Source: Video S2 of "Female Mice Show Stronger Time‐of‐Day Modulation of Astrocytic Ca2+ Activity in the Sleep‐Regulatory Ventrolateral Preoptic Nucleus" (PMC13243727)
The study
The authors image acute 300 µm coronal brain slices containing the ventrolateral preoptic nucleus (VLPO), a sleep-promoting hypothalamic nucleus, from male and female adult mice (P50 to P60) killed at one of two times of day, and compare astrocyte calcium activity.

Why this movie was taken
It is the representative recording for a male killed at ZT-14 (dark phase, lights off at ZT-12). Tamoxifen-treated GFAP-CreERT2::GCaMP6f mice express the calcium sensor GCaMP6f in astrocytes (shown in grey, brighter when calcium rises). Activity is spontaneous, with no stimulation. Single panel, two-photon, 920 nm excitation, 40x objective, 32 °C, median-filtered. Recordings were acquired at 3 Hz for 5 min; the movie's playback speed and the portion shown are not stated. About half the frames are duplicates. No clock or scale bar.

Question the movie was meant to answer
What spontaneous calcium activity do astrocytes show in this slice, where, how often and for how long?

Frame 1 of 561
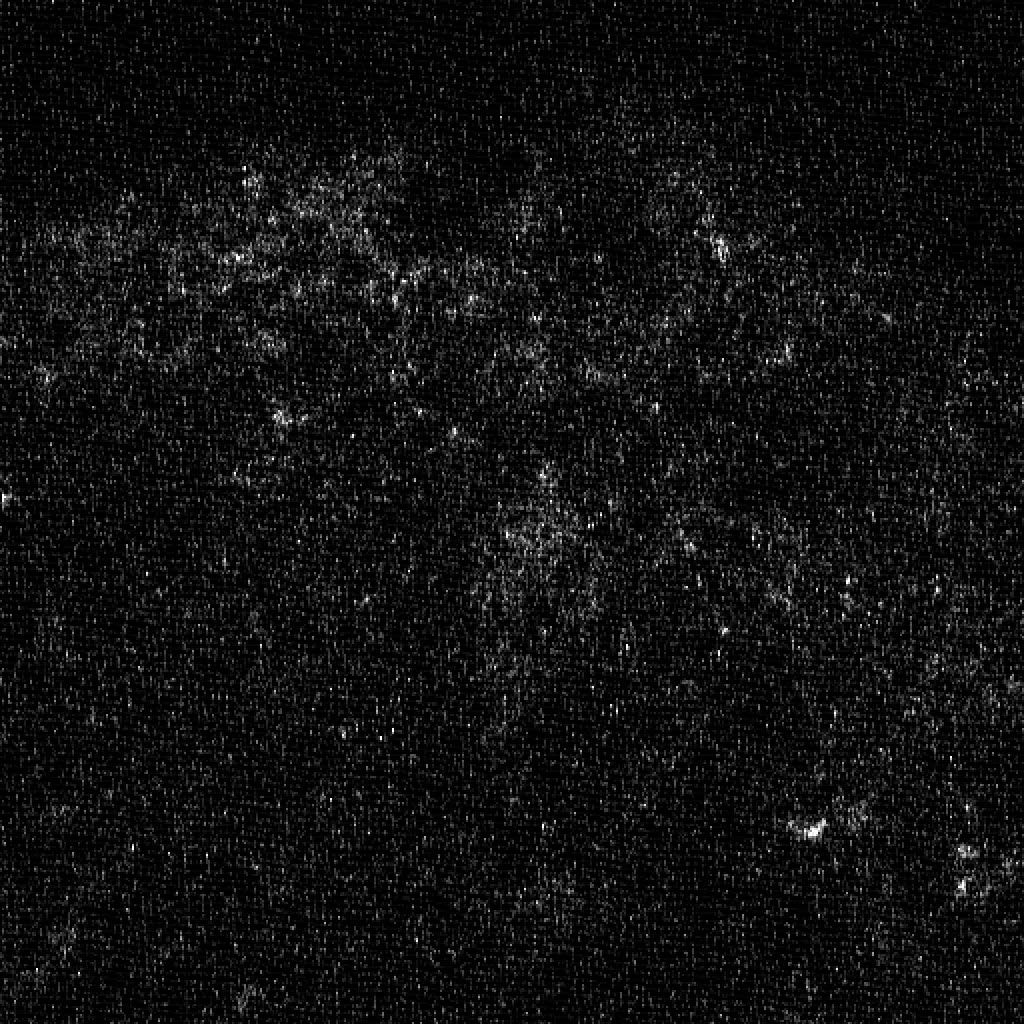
The VLPO astrocytes are mostly near resting calcium as the recording opens. GCaMP6f gives only a faint, patchy haze, probably the fine, spongy processes of several cells whose branches are too thin to resolve. A few small spots stand out, the strongest in the lower right of the field, but one frame cannot tell a calcium event in progress from a soma or thick branch that simply holds more sensor. Dark areas may contain neurons, vessels, or astrocytes that did not recombine or are too quiet to see.

In other brain regions, astrocyte calcium rises when Gq-coupled receptors drive IP3-mediated release from the endoplasmic reticulum, with added influx through membrane channels and mitochondrial efflux in fine processes. Pumps then clear it over seconds. Events can stay within a microdomain or spread through a cell, and they may influence transmitter uptake and the release of signals such as ATP, which becomes adenosine, a sleep-promoting signal that acts in the VLPO.

No stimulus is given, so any rise will reflect activity generated within the slice. This male was killed two hours into the dark phase, when mice are usually mostly awake; the recording asks where its astrocytes signal, how often and for how long.

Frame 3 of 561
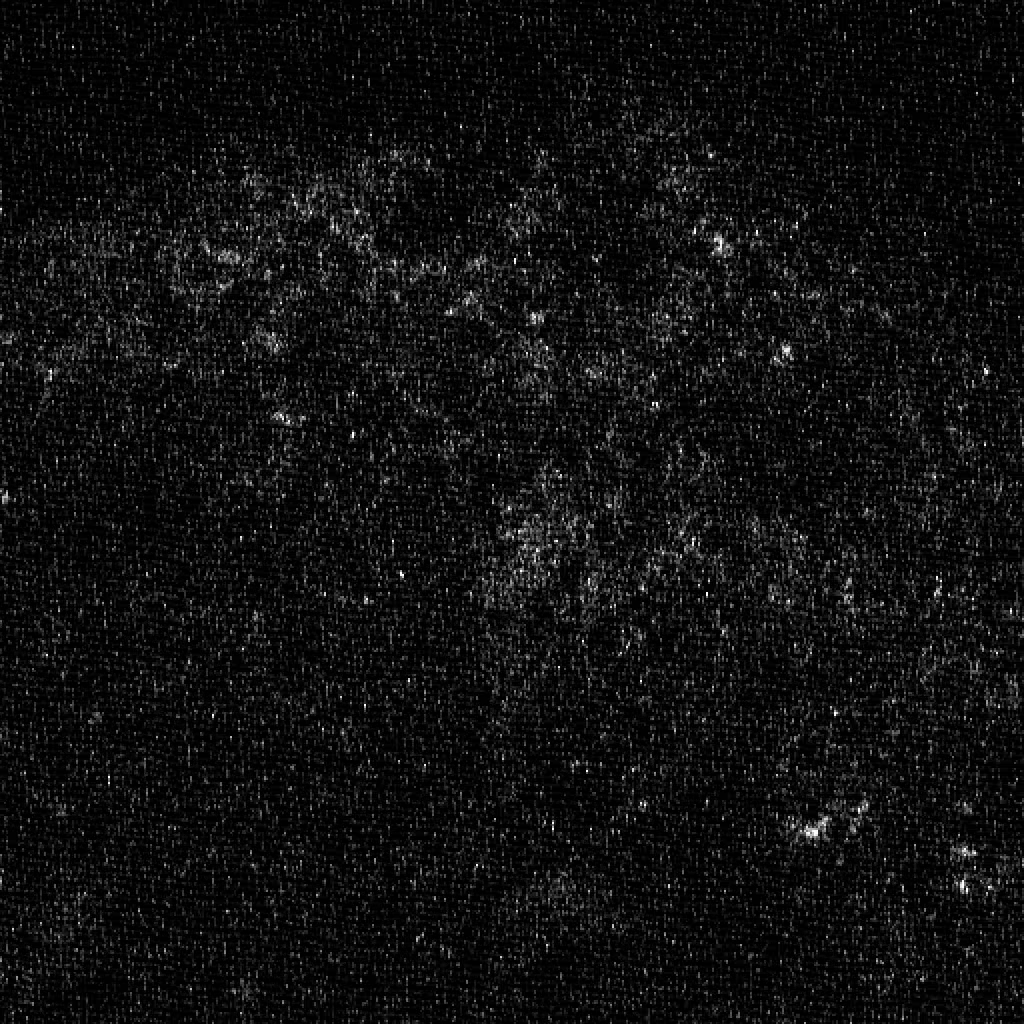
The astrocytes show no clear calcium event over this interval and stay near their starting level. The brightest spots and the diffuse patch of fine processes in the middle of the tissue keep their places, while the dimmer grain around them changes from frame to frame by no more than detection noise.

The persistence of the brightest spots shows that they are real features of the tissue. They are probably somata or thick branches, where a larger volume of cytoplasm holds more GCaMP6f at resting calcium. Three frames cannot exclude a slow event already under way, since astrocyte calcium rises in other slice preparations often last several seconds or longer. A fall back toward the surrounding level would point to an event, and a steady signal to resting sensor. One small spot in the upper tissue looks slightly sharper now, but that is within the flicker and does not count as a microdomain event.

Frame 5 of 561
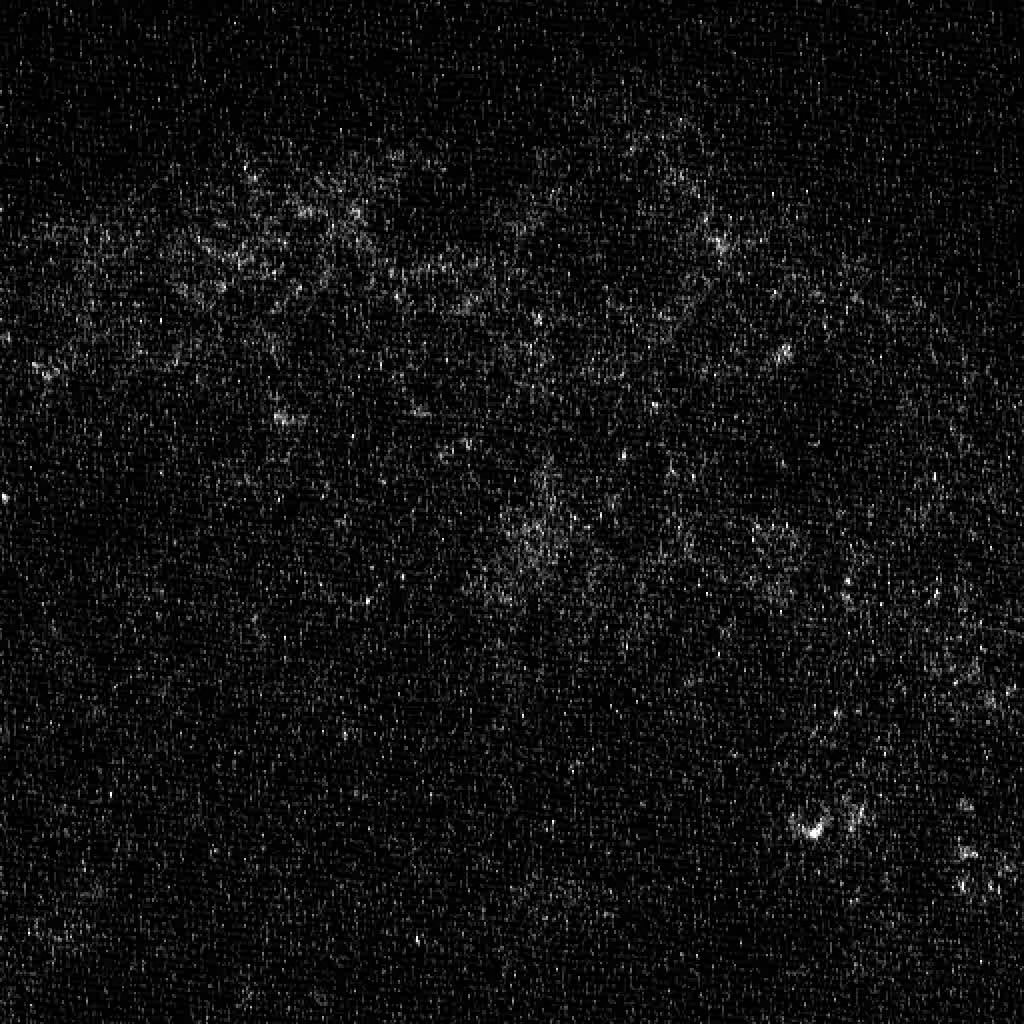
The astrocytes remain near resting calcium, with no event that stands clear of the noise. The small spot in the upper tissue that looked sharper last time has softened again, which supports reading it as flicker. The central patch of fine processes also looks slightly dimmer, but that difference is too small to count as calcium clearance.

The strongest site, in the lower right, holds its signal and now appears as a short curve around a darker gap, with a fainter neighbour beside it that looks a little fuller than before. The curve may be a thin rim of astrocyte cytoplasm around a nucleus, since GCaMP6f is largely kept out of nuclei, or a process hugging an unlabelled cell; the noise is too high to choose. Its steadiness still fits resting sensor in a thick compartment, although a sustained calcium elevation that began before the recording remains possible. The neighbour's slight gain would need to keep building to suggest a local rise.

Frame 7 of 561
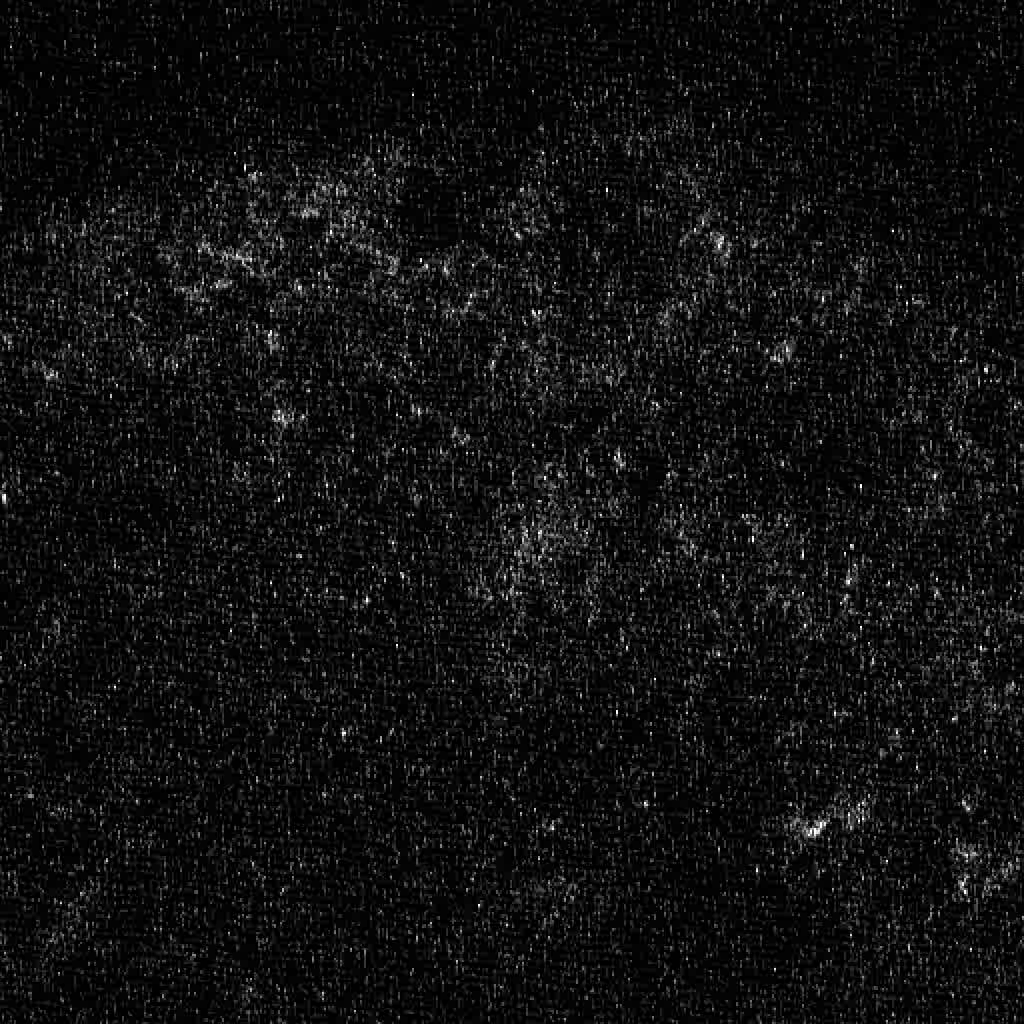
The astrocytes still show no calcium event that stands clear of the noise. The central patch of fine processes is slightly fuller again, so its earlier dimming was fluctuation around a resting level rather than clearance.

At the strongest site, in the lower right, the peak looks a little weaker and the signal now runs as a short streak toward its fainter neighbour. The neighbour did not build steadily: it faded and then returned, so its earlier gain does not qualify as a local rise. The curve has not kept its shape, which weakens the idea of cytoplasm around a nucleus. One process, or two adjacent ones, sampled through noise would fit as well. A calcium signal spreading between them would look similar, but it should brighten the link progressively over the coming frames.

A dark gap persists within the upper haze. It is about three times as wide as the small round holes scattered through the labelled tissue, which are probably unlabelled cell bodies, so a vessel or a space without labelled processes fits better than one soma.

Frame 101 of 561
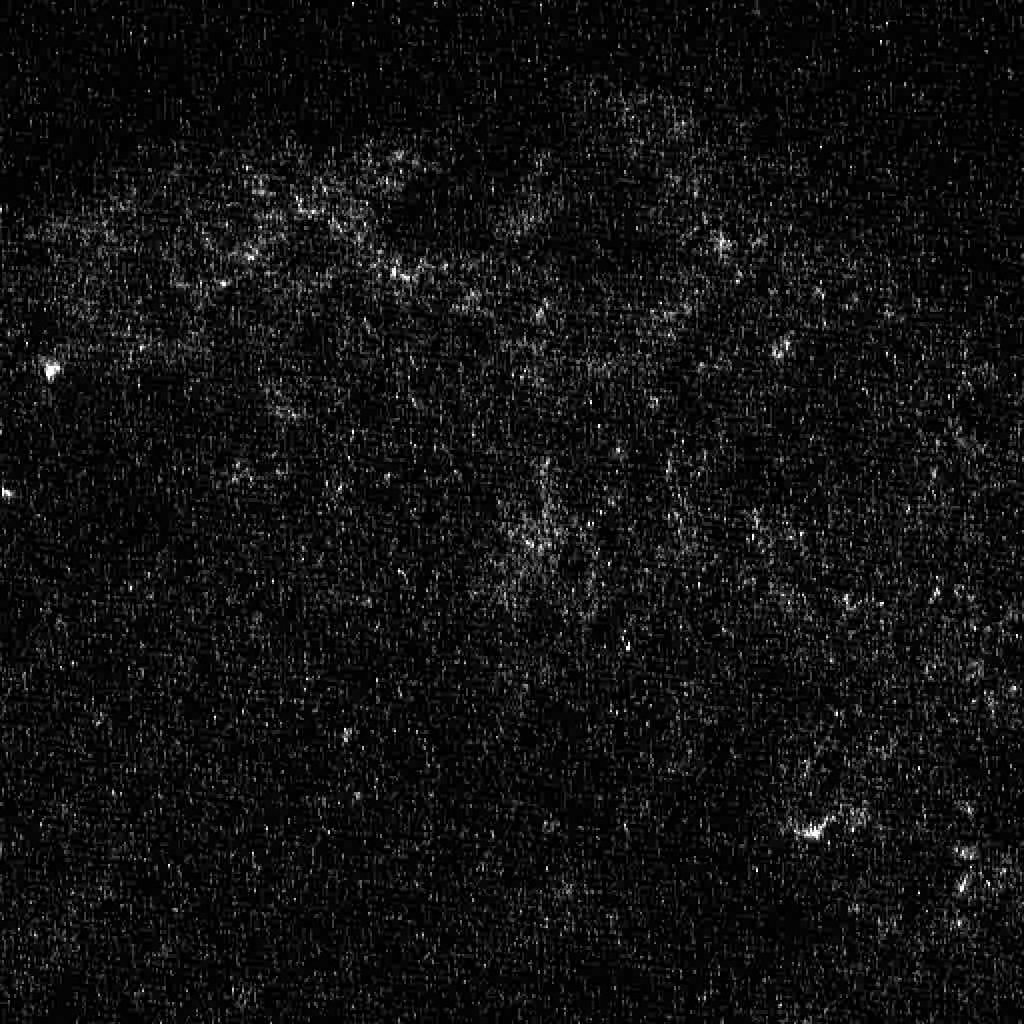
Several astrocyte compartments have now produced brief calcium rises, each in its own place. The clearest, near the right edge of the tissue, began at about frame 79, roughly doubled its GCaMP6f signal across a small patch of processes, stayed above half height for about 15 frames and had ended before this frame. That is about 5 s if the frames run at 3 Hz, or 8 s if the movie spans the full 5 min. A smaller rise to the right of the central patch peaked near frame 27. A signal that rises and falls at one fixed place fits calcium entering the cytoplasm and then being cleared, by store release or influx that the sensor cannot tell apart.

Processes along the lower border of the upper dark gap brightened by more than half between about frames 70 and 80, and an adjacent stretch rose with them. The tissue hardly moved during those frames, so a local calcium rise is likely; it has only partly subsided.

The compact site near the left edge behaves differently. It climbed gradually over the first 45 frames or so, while tissue at that edge was sliding, and then held level. A thick compartment drifting into focus explains this better than a transient. The lower-right streak and central patch show no spreading signal.

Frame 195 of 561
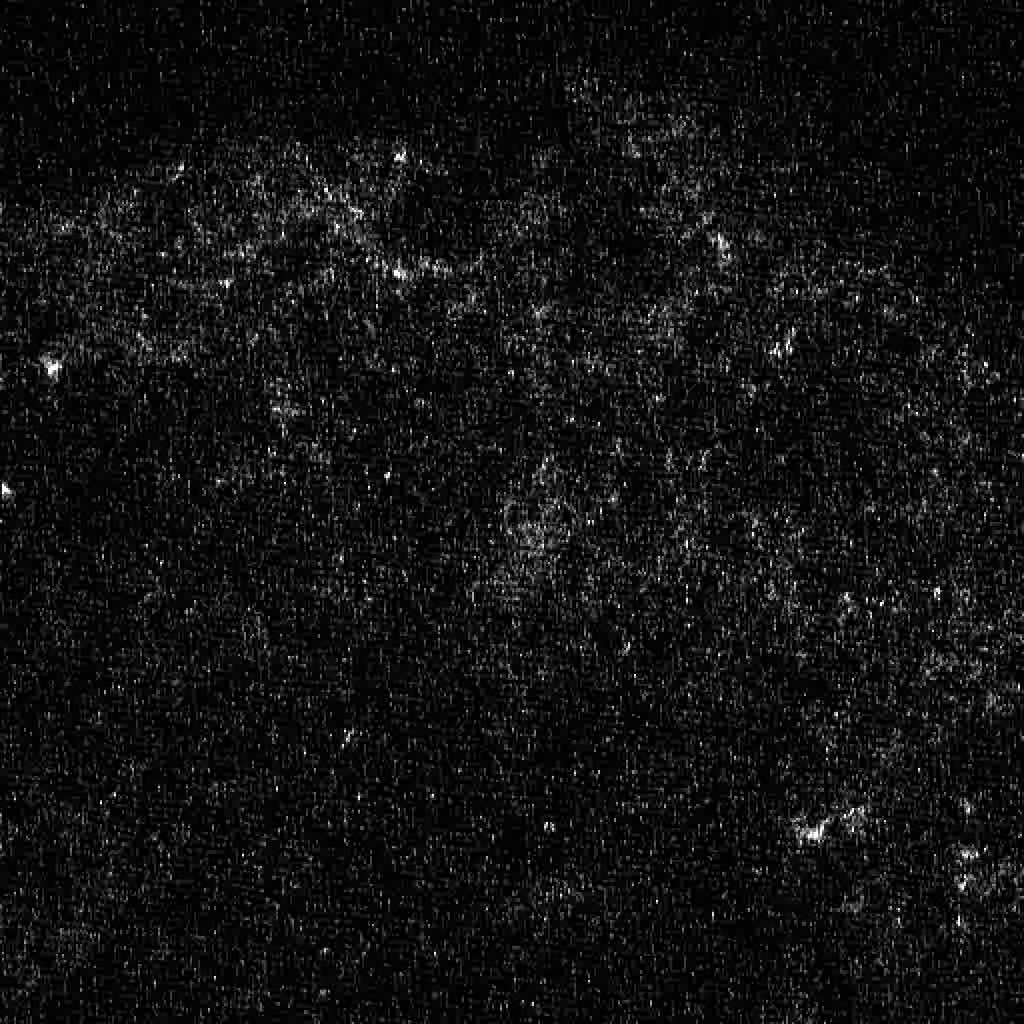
The astrocytes have kept signalling in separate compartments since the previous note. Just below and left of the central patch, a small group of processes rose from about frame 107, peaked near frame 130 at more than twice its resting signal in the brightest part, and returned most of the way by about frame 155. It waxed and waned on the way, as if release or influx repeated before clearance finished. A smaller compartment in the upper right of the tissue rose and fell within about 15 frames around frame 183. In neither case did a rise travel on through the surrounding processes.

A small focus just below the faint cluster left of the central patch has begun to brighten during the last 25 frames or so. It is still compact at this frame.

The compact site near the left edge holds its plateau, which supports a thick, sensor-rich compartment in focus. The spot on the upper margin of the dark gap has brightened slowly and almost steadily, with no separate onset or fall, so gradual drift into focus, or a very slow calcium change, fits better than a microdomain transient. The process on the gap's lower border keeps its raised signal. The lower-right streak persists within its flicker.

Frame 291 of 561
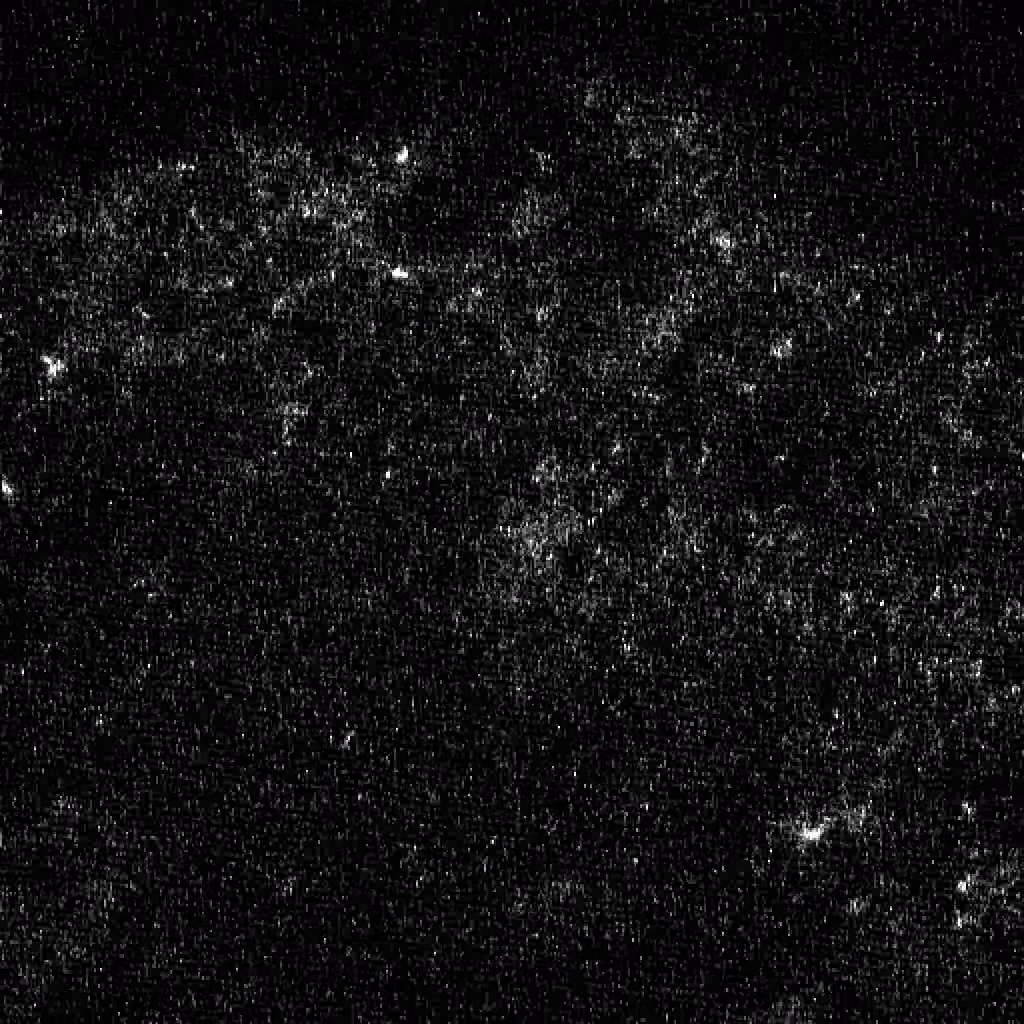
One astrocyte compartment below the cluster left of the central patch has completed the largest calcium rise in area so far. From the small focus seen before, signal expanded within about 10 frames to a patch wider than one of the round, cell-sized holes, peaked near frame 206 at nearly three times its resting level, and was back near baseline by about frame 240. It stayed above half height for about 30 frames, roughly 10 s at 3 Hz or 17 s if the movie spans 5 min. The outward expansion fits release that recruits neighbouring sites, although diffusion of calcium through connected branches could add to it. The cluster beside it did not rise in step, so the signal remained local.

A smaller compartment in the right-hand part of the tissue rose in the same confined way. It peaked near frame 285 at more than twice its resting signal beside a steadier neighbour, lasted about 9 frames at half height, and has almost faded now. Another compartment, right of the central patch, fluctuated through several peaks between about frames 210 and 263, so clearance there was repeatedly interrupted.

The spot on the dark gap's upper margin continues its slow rise, and the left-edge site and lower-right streak hold steady. No wave passes between these sites.

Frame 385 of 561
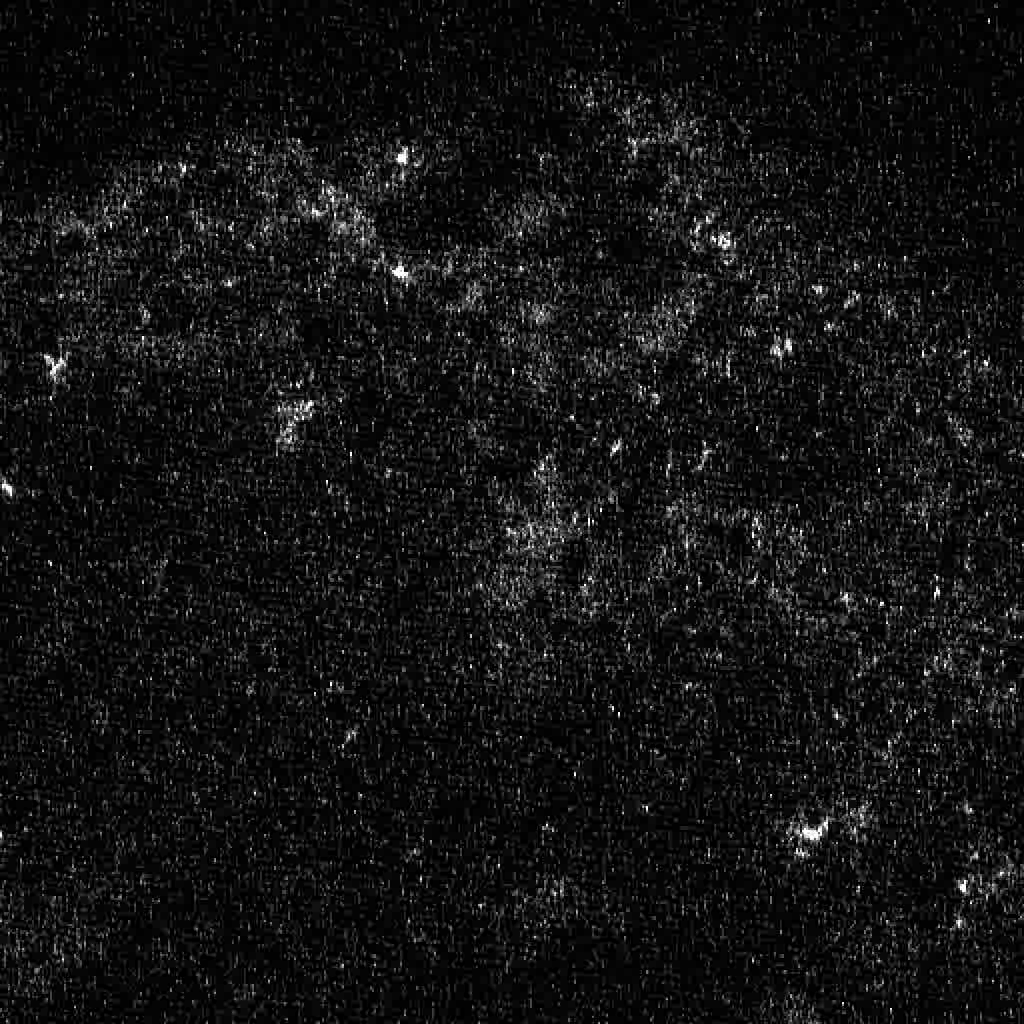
VLPO astrocytes keep producing short, confined calcium rises while one territory brightens far more slowly. Below and right of the central patch, a patch of processes rose from about frame 293, peaked near frame 303 at about three times its resting level, and lasted about 16 frames at half height, 5 to 9 s depending on the frame rate. A steadier bright spot next to it did not change with it. On the left, below the cluster, a tiny compartment flashed twice, near frames 321 and 344, each time for only about 6 frames. Return of signal at one spot within seconds suggests a microdomain that can recover and fire again. Weaker rises also came and went in the upper right of the tissue.

The cluster left of the central patch has brightened by about 60% since the previous note, most of it between about frames 300 and 370, and is levelling off. It is irregular, like a clump of branches. A slow ramp without a fall is unlike the brief events around it. It may be a sustained calcium elevation, but the tissue is still creeping at this end, so branches moving into focus explain it equally well.

The long-lived sites on the dark gap's margins remain bright, and no signal spreads from the cluster.

